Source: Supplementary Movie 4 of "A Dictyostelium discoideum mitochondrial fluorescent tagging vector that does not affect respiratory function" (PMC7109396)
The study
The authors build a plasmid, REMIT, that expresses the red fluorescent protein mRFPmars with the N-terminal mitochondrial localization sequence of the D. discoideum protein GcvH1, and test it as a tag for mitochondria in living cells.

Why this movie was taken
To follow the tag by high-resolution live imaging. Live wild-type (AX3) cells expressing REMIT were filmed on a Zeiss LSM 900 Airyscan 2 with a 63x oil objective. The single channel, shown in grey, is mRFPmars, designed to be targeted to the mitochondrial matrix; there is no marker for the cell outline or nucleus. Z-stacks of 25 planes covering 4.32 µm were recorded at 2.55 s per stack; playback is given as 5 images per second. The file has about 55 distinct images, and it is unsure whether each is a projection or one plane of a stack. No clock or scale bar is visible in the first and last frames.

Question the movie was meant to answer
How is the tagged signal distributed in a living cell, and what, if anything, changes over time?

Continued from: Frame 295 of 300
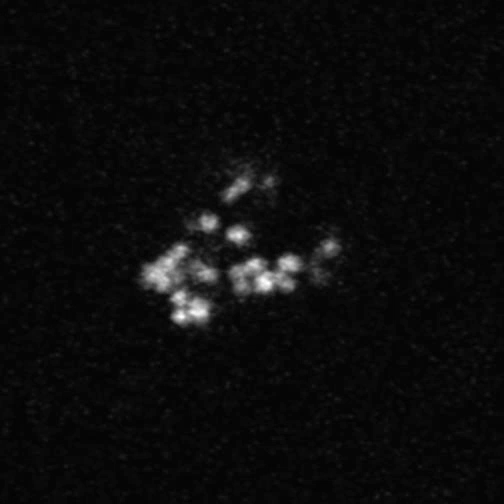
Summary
The amoeba keeps mRFPmars in discrete round-to-rod-shaped bodies, as expected if the GcvH1 leader directs import into the mitochondrial matrix. The file holds 50 distinct images, so at one stack each it covers about 125 s. At the start, about a dozen bodies surround a dark interior, and by about 18 s (frame 43) they nearly ring it. By about 30 s (frame 73) they form a ring of short rods with an upper cluster. At about 64 s (frame 151) they are spread out, many lying roughly parallel, but that order goes within one image step. By about 87 s (frame 205) they are grouped above and along a lower arc, and by about 125 s (frame 295) most lie in compact clusters with a few outlying bodies.

Neighbours move differently within 2.55 s: shifting and turning the whole pattern hardly improves the match between successive images (mean correlation 0.72 before, 0.75 after), so whole-cell drift is not enough. In other wild-type Dictyostelium, nocodazole slows mitochondria by about half, while latrunculin cuts the share that move by about three quarters [PMC4801864]. Microtubule transport, actin and flow may all contribute here, but none is labelled.

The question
The movie answers it partly. It shows clearly that the signal is punctate to rod-shaped, with little between bodies, and that this holds throughout (frames 1, 73, 151, 205 and 295). In sampled images the dark interior is only about 1 to 7% as bright as the bodies above background, and some of that is probably out-of-focus light. What changes is the position, orientation, grouping and apparent shape of the bodies. The summed signal also varies about twofold and recovers within seconds to tens of seconds, which fits mitochondria moving in depth. The display seems to be rescaled image by image, so bleaching or a change in total tag cannot be judged.

Mitochondrial identity fits the design and shapes but is not proved, because there is no second marker. Fission and fusion are not established: the best fission candidate (frames 73–85) could be two touching mitochondria separating. Nothing here shows whether the tag affects respiration or cell health.

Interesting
First, the dark interior repeatedly empties and refills (cleared in frames 127 and 271, entered in 139 and 247). A nucleus shifting in depth or plain cytoplasm fits best. A contractile vacuole cycle fits less well where the change takes one image step, since labelled vacuoles in other wild-type cells in water last about 34 s on average [PMC7262877]. I am confident of the pattern, not the cause. A nuclear or vacuole-membrane marker imaged in full 3D would decide.

Second, mitochondria touch repeatedly without evident lasting fusion. Two round bodies travel together for about 10 s and stay distinct (before frame 271), and a bridge breaks within one step (frames 289–295). Separation alone does not exclude brief fusion: transient events are nearly half of fusions in other cells [PMC9626967], and other wild-type Dictyostelium show about one fission and one fusion per minute [PMC3492061], so a few could be hidden here. I am moderately sure of the separations. Photoactivating one mitochondrion's matrix would test mixing.

Third, some bodies stay almost still while others rearrange. One spot on the flank keeps a body within about a quarter of its width for ten images, about 23 s (frames 181–240); no other place holds one for more than six. Elsewhere a body approaches a column that does not come to meet it, over about 7.5 s (by frame 289). Together these suggest tethering of some mitochondria and selective transport of others, with moderate confidence, because crowding blurs identity late on. Faster imaging with labelled microtubules and actin, then nocodazole or latrunculin, would test this, bearing in mind that latrunculin also changes how many mitochondria move.

